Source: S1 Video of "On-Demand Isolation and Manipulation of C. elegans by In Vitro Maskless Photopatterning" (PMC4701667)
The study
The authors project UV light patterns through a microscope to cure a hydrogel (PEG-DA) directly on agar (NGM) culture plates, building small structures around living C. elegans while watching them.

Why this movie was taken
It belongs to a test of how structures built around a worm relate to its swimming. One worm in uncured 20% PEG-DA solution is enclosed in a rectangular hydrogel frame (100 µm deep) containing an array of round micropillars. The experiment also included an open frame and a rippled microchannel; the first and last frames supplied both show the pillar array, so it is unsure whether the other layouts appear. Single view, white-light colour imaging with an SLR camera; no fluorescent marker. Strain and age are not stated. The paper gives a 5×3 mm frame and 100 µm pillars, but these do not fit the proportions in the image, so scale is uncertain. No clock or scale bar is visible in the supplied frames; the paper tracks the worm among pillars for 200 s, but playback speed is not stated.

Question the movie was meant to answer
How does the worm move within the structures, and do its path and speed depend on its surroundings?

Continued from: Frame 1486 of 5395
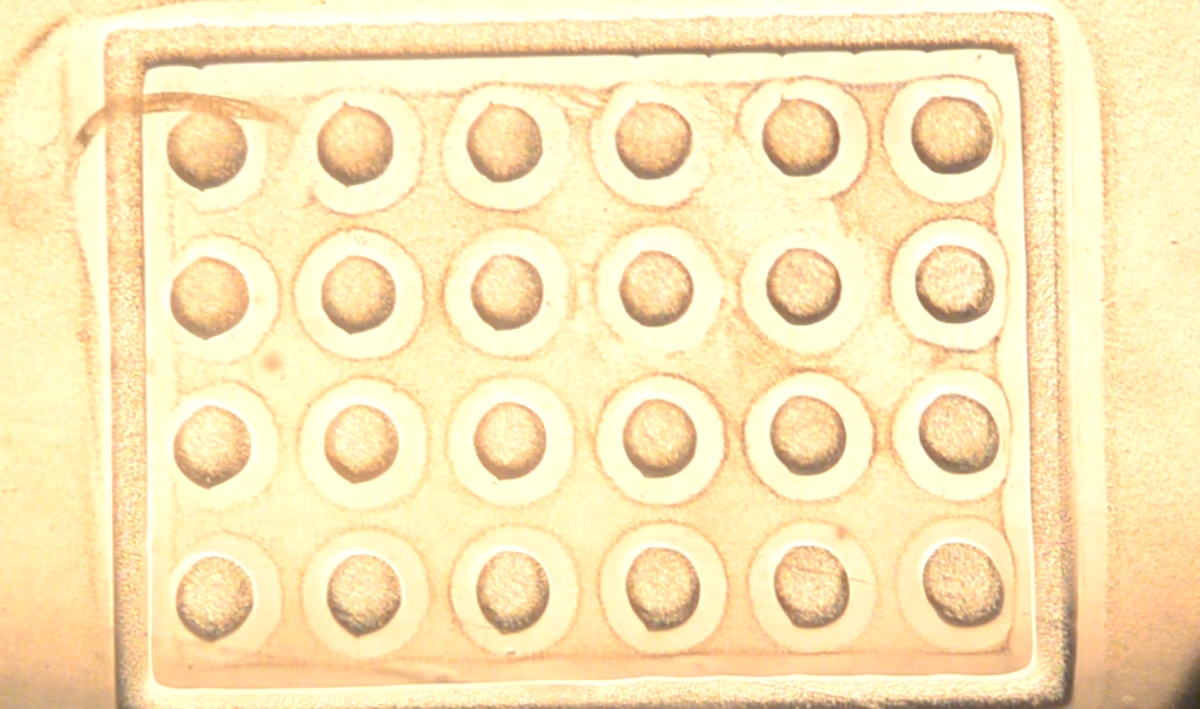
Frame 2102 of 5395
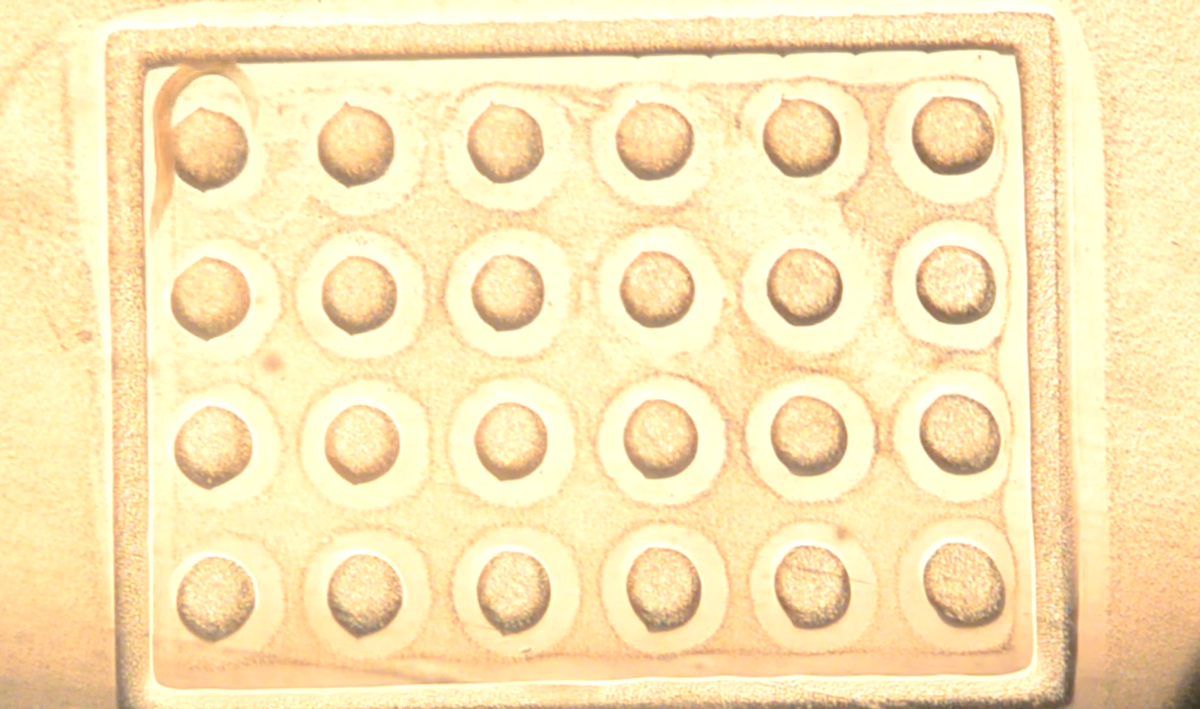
The worm has abandoned the crossing by backing out and then turning, so the gel did not lastingly pin it. It still beats across the short wall until about frame 1691, its head outside. From 1693 the tail bends toward the long wall and leads the body back into the frame, and by 1738 the head is inside. By 1756 the head points between the corner post and its neighbour, and by 1774 to 1801 the body has closed into a ring, which needs strong muscle shortening along one side of nearly the whole body. In other work, long reversals often end in such deep omega turns, letting a worm leave an obstacle (PMC3614513); this sequence matches.

The head then leads along the long wall away from the corner, but gains only about a third of a body length by 1909. From about 1954 the worm backs up again. Its tail leads into the corner, rounds the corner post by 2089 and lies along the inside of the short wall by 2102, while bends run from tail to head. The pale tip and dark patch trail throughout, so this is a long reversal. Wall and post probably steer its path by limiting the bends; whether touch triggered either reversal is not shown.

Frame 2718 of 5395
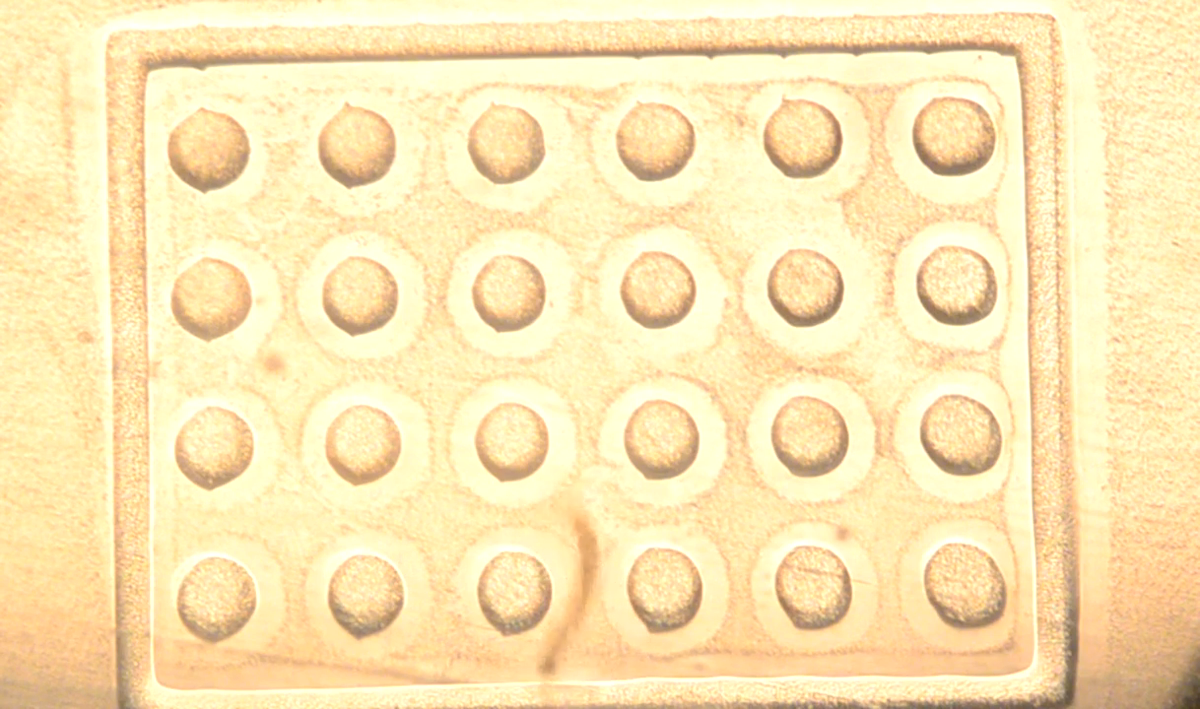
The worm has turned out of the corner and crossed to the opposite long wall, so its surroundings had slowed it without exhausting it. Its reversal ends between the first two posts beside the short wall, where the body closes into a ring at frames 2161 to 2179. By 2188 the head emerges pointing away from the corner, a second omega-like turn. It then follows the short wall head first, several bends overlapping the gel edge at 2205 and the tail crossing it at 2278, and is longer and flatter by 2307.

From 2377 it turns into the array and swims diagonally between the posts, covering about 1.4 body lengths by 2476 and reaching the far wall. In other work, worms push off posts spaced about half a body length apart and swim far faster along array diagonals (PMC2430527). The posts here are spaced similarly, so they may have helped.

Travel then stops. The body wraps around the third post from 2530 to 2611, its tail tapering beside the wall and its head between the third and fourth posts. The head then curls inward and the front of the body closes into a tight ring beside that post until 2674. The head comes out facing the long wall by 2692, another sharp turn, and the worm is still beating there at 2718.

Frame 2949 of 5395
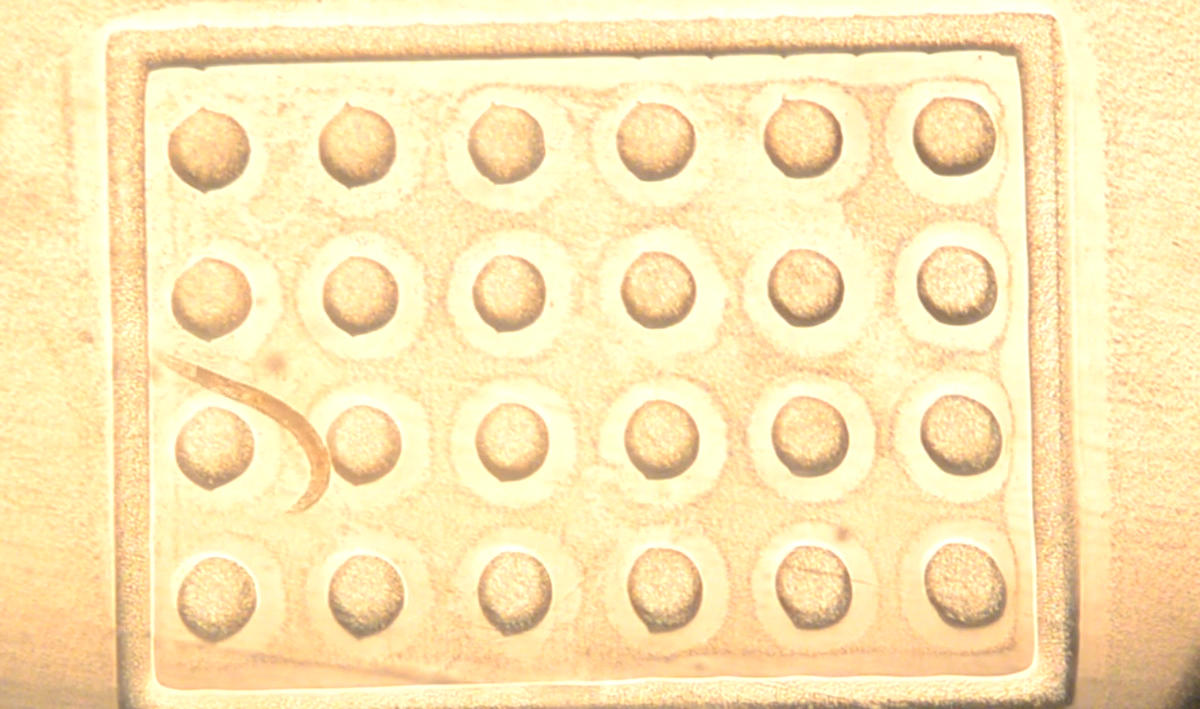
The worm leaves the long wall and threads between the posts to a short wall, moving quickly through open gaps and slowly once it meets the next post. By frame 2757 it hooks around the post beside it, and at 2795 it arches between that post and the long wall. By 2833 it stretches in an S between the second posts of the outer and inner rows, about a body length of travel in one sampling step. Opposing muscle bands are probably contracting in alternating segments, a pattern well suited to thrust.

Progress then falls. The body nearly straightens at 2872, bends into a C at 2911, and partly opens by 2949 as one end reaches the short wall. Its midbody bends along the neighbouring post's edge in both later frames, so the post may guide or brace it as much as block it. This differs from the earlier apparent crossings of gel. The fine trailing tip at 2833 is probably the tail, favouring forward swimming, although both ends now look narrow.

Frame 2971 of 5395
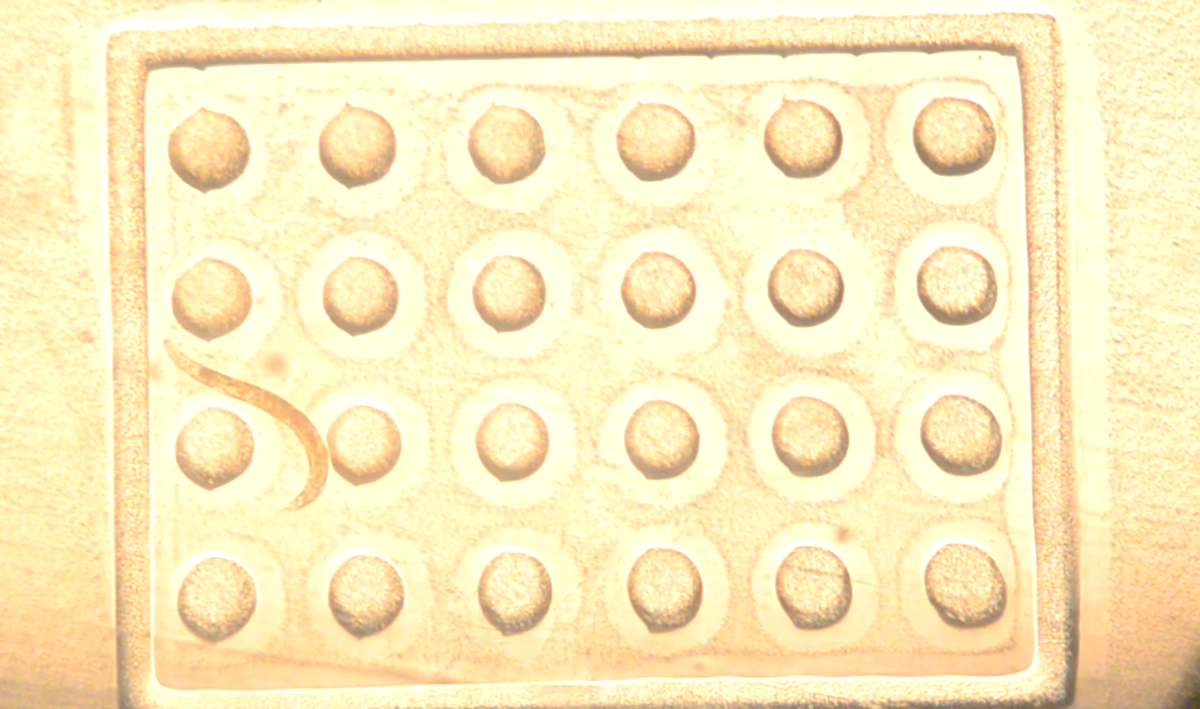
The worm is bending only the end at the short wall, while the rest of its body stays braced along the inner post without advancing. That end still points at the wall at frame 2960. By 2967 it has turned along the wall toward the neighbouring post, and by 2971 it has drawn slightly back from the gel, turning the open C into a shallow S. The midbody and far end barely shift, so muscle near the wall-side tip has probably shortened on the side facing that post, without a wave passing along the body.

In other work, the worm's head and neck muscles can bend separately from the rest of the body. Such a local swing therefore modestly supports the wall-side end being the head, as forward swimming implied. It could be probing the wall, responding to touch, or starting the next stroke; passive deflection is less likely because the body is not pushing forward.

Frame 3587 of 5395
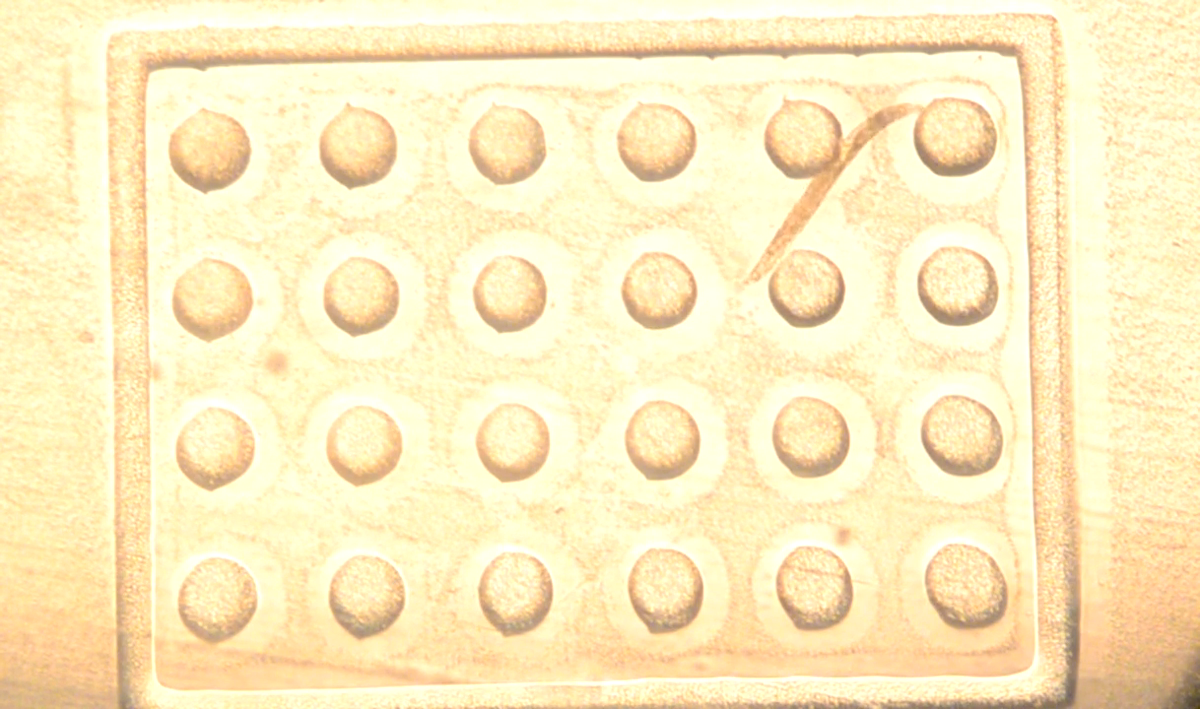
The worm has backed off the short wall, turned sharply and crossed the pillar array diagonally. From frame 2989 its tail leads away past the inner post while the pale head trails, and bends run from tail to head, a reversal of about half a body length by 3043. The head then curls around and the body stays closed in a ring just beyond that post from 3061 to 3106, probably through sustained shortening of muscle along one side. It unwinds head first into the arena. This is a third reversal followed by a deep turn, a sequence that in other work redirects worms after contact (PMC3614513), although touch itself is not shown here.

The worm advances along a lane between rows by 3151, then beats almost in place through 3286, so it can stall away from the walls, though its head may be meeting the next post. It next runs diagonally, about one body length between 3286 and 3466, pauses until 3520, and nears the opposite corner post by 3587. The end with the pale tip and dark patch leads and bends pass back from it, so this is forward swimming. Its curves skim post edges at 3382 and 3587, so the pillars may guide or brace it without stopping it.

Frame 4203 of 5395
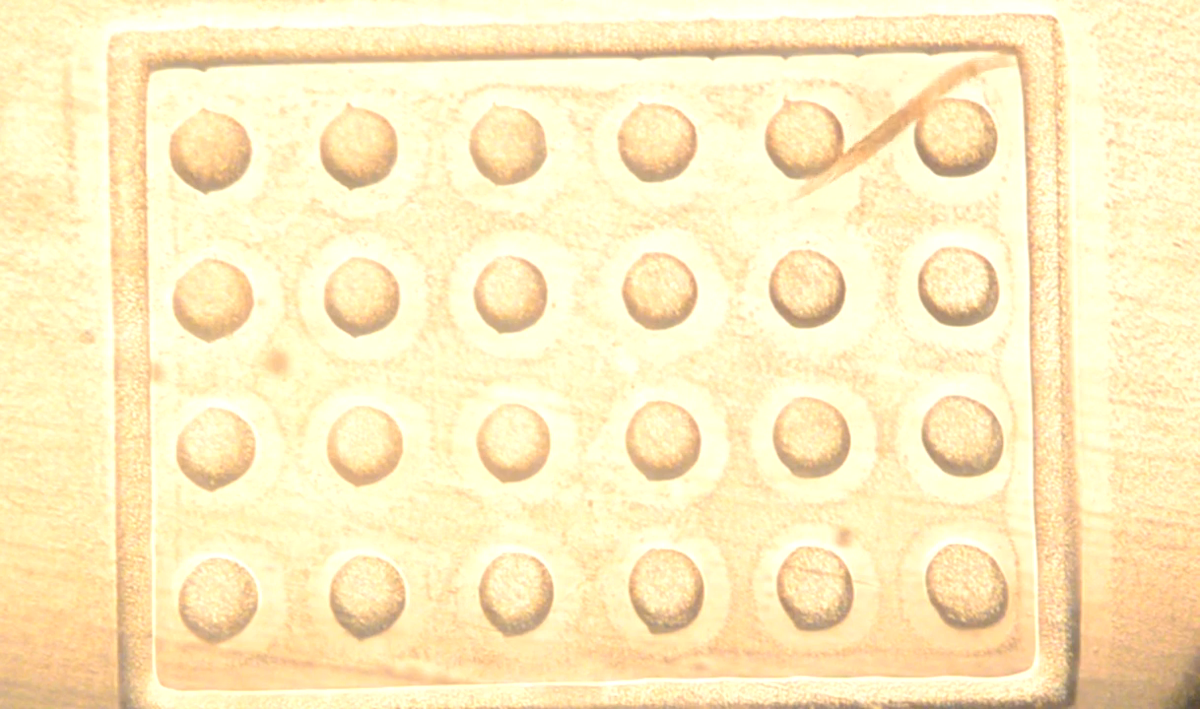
The worm has stopped travelling and now works back and forth in the gap between the corner post and its neighbour. Its body usually lies along the neighbouring post's inner edge. By frame 3792 it has moved toward the corner, bowed into an arch with one end beside the long wall. It then falls back through gentle S-bends until, at 4100, its ends again lie near the corner post and second-row post, almost where it began. By 4203 it is straighter and has advanced again, by less than half a body length, to the corner of the frame.

The pale tip and dark patch stay at the corner end, so the head is pushing into the gap and the tail points back toward the second-row post. The head makes its widest swings at 4033 and 4069, bending back toward the neighbouring post. Bends still tend to run from head to tail, so the worm is mostly trying to swim forward. The wall and two posts probably limit the bends or block the front, cutting the fast travel seen earlier. The backward shift could be a short reversal or passive recoil, and no coil follows it, unlike the earlier reversals.

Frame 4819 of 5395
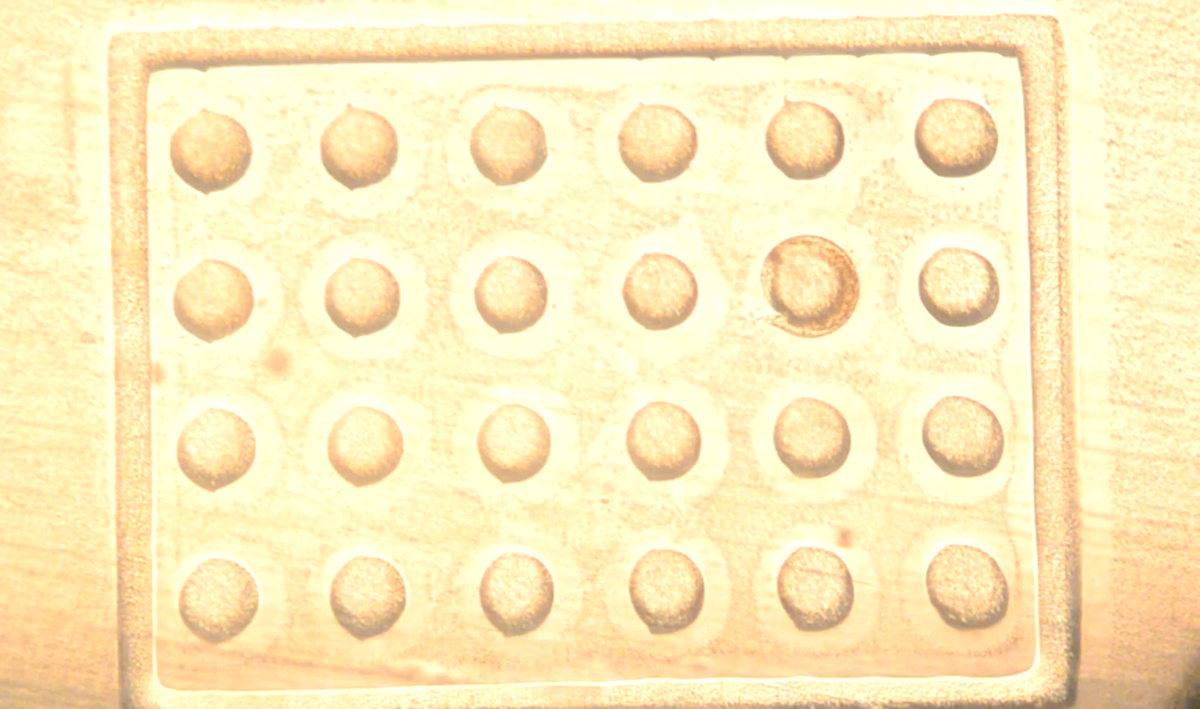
The worm has escaped the corner tail first and wrapped nearly its whole body around a second-row post. Until frame 4614 it makes little net progress, shifting back and forth between the corner post and its neighbour, its head toward the corner. From 4618 the tail bends into the lane beyond and draws the body after it. The body is in a U by 4663, its head still beside the neighbouring post, holds nearly still through 4699, and lies free in the lane by 4716. The end toward the corner keeps its pale tip and dark patch, so the worm leaves the corner by reversing.

By 4744 the tail has curled tightly, and by 4771 the head has swung across toward the first row while the tail slides along the second-row post. The head then bends over, and from 4807 through 4819 the body forms a close ring around the post, probably through sustained shortening of the muscle facing it.

This is another reversal followed by a deep bend, as at the short walls, which favours an omega-like turn. The post lies inside the ring, so it may also have shaped or held the curl.

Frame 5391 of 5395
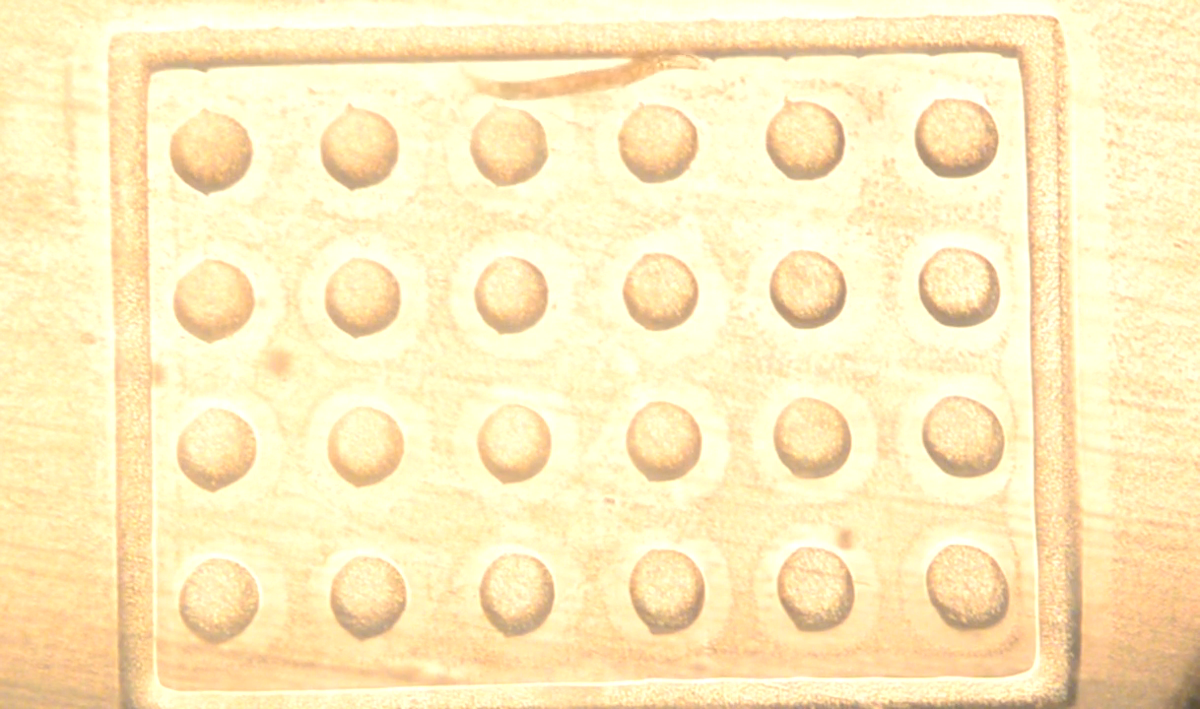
The worm has unwrapped from the post head first and headed off in a new direction, which supports reading the coil as a reorienting turn, although the post may also have shaped it. The ring holds until about frame 4861, the head lifts out by 4870, and by 4914 the body is an S with its tail still hooked around the post and its head reaching the first row. The muscle that held the tight curl has therefore probably relaxed, and alternating bends have resumed.

The head passes between two first-row posts toward the long wall by 4996, but the body then slides back by about a third of its length and lies nearly straight along the second-row post by 5105. It may have backed up briefly or slipped. It then passes between the same posts, advancing over half a body length by 5200 and somewhat less by 5296, when it lies along the long wall. The pale tip ahead of a dark patch leads, and bends run back from it, so this is forward swimming.

By 5391 the bend has changed but the worm has not advanced, its rear overlapping the wall's edge. Across the movie, the fastest travel is diagonal between posts, and it repeatedly falters at walls and posts while the motor rhythm continues.

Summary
The worm swims by shortening body-wall muscle on alternating sides; in other work, motor neurons and stretch feedback coordinate these bends. Playback speed is not stated, so times are frame numbers. It swims in an open frame until posts are cured around it at about 505–523. At 529–617 its body crosses a setting post's footprint and slides forward slowly, then pulls free by about 658. It reaches a corner by 672 and beats across the short wall, its head outside, until about 1691. It then backs out and coils (1774–1801), follows the long wall, backs into the corner, and coils again beside the short wall (2161–2179). It crosses diagonally to the opposite long wall by about 2476, coils beside a post (2638–2674), threads the posts to a short wall, and stalls with its midbody against a post (2881–2989). It reverses, coils (3061–3106) and runs diagonally to the opposite corner by 3587. It shuttles there until about 4614, backs out, coils around a post (4807–4861), and reaches a long wall by 5296. Bending persists throughout, so stalled travel does not mean an exhausted motor system.

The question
The movie answers this partly. The path changes with the surroundings: the worm reverses and turns after meeting walls and corners, runs along walls, threads lanes and bends against posts. Net travel also differs by place. Before the posts it moved at most about 0.4 body lengths in 90 frames (200–290). Among posts its best runs were about 0.9 body lengths in 45 frames (2791–2836) and 1.4 in 100 frames (2377–2476). Across the short wall it gained only about 0.1 in 800 frames (901–1693). Posts also stalled it (2530–2611, 2881–2989), and so did a lane (3151–3286). In other work, posts about half a body length apart, as here, let worms push off and swim far faster along array diagonals than in open fluid (PMC2430527). If the pillar section is the paper's 200 s track, playback is about 24 frames per second, but this is an inference. With one worm, a short open-frame period and no channel in the frames checked, spontaneous pauses and turns cannot be separated from effects of the structures.

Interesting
1. The worm's body overlaps gel early (529–617, 676–1720), yet later often bends beside posts (2881–2989, 3382–3587). It was already in place as the posts set, so soft gel may have let it through; a thinning fluid film might also have closed the route later. Confidence is low: focus changed, and overlap with a wall recurs at 2134–2287 and by 5391. Depth-resolved imaging at controlled curing times and fluid heights would test this.

2. Five coils occur among the posts, and four follow visible tail-first reversals (1693–1738, 1954–2107, 2989–3043, 4609–4753); new headings follow. They are probably reversal-linked omega turns that help a worm leave dead ends. Confidence is moderate to high for reorientation but low for touch as the trigger, because a coil also occurred in the open frame (118–136). Continuous tracking of wild-type and touch-defective *mec-4* worms, including in open fluid, would test it.

3. The head swings at the wall while the body stays braced on a post (2960–2971). Probing may be separable from propulsion. Confidence is moderate: the pale tip and dark patch mark the head, but the cause of the swing is not shown. Muscle calcium imaging, with and without a post, would distinguish active bending from passive deflection.

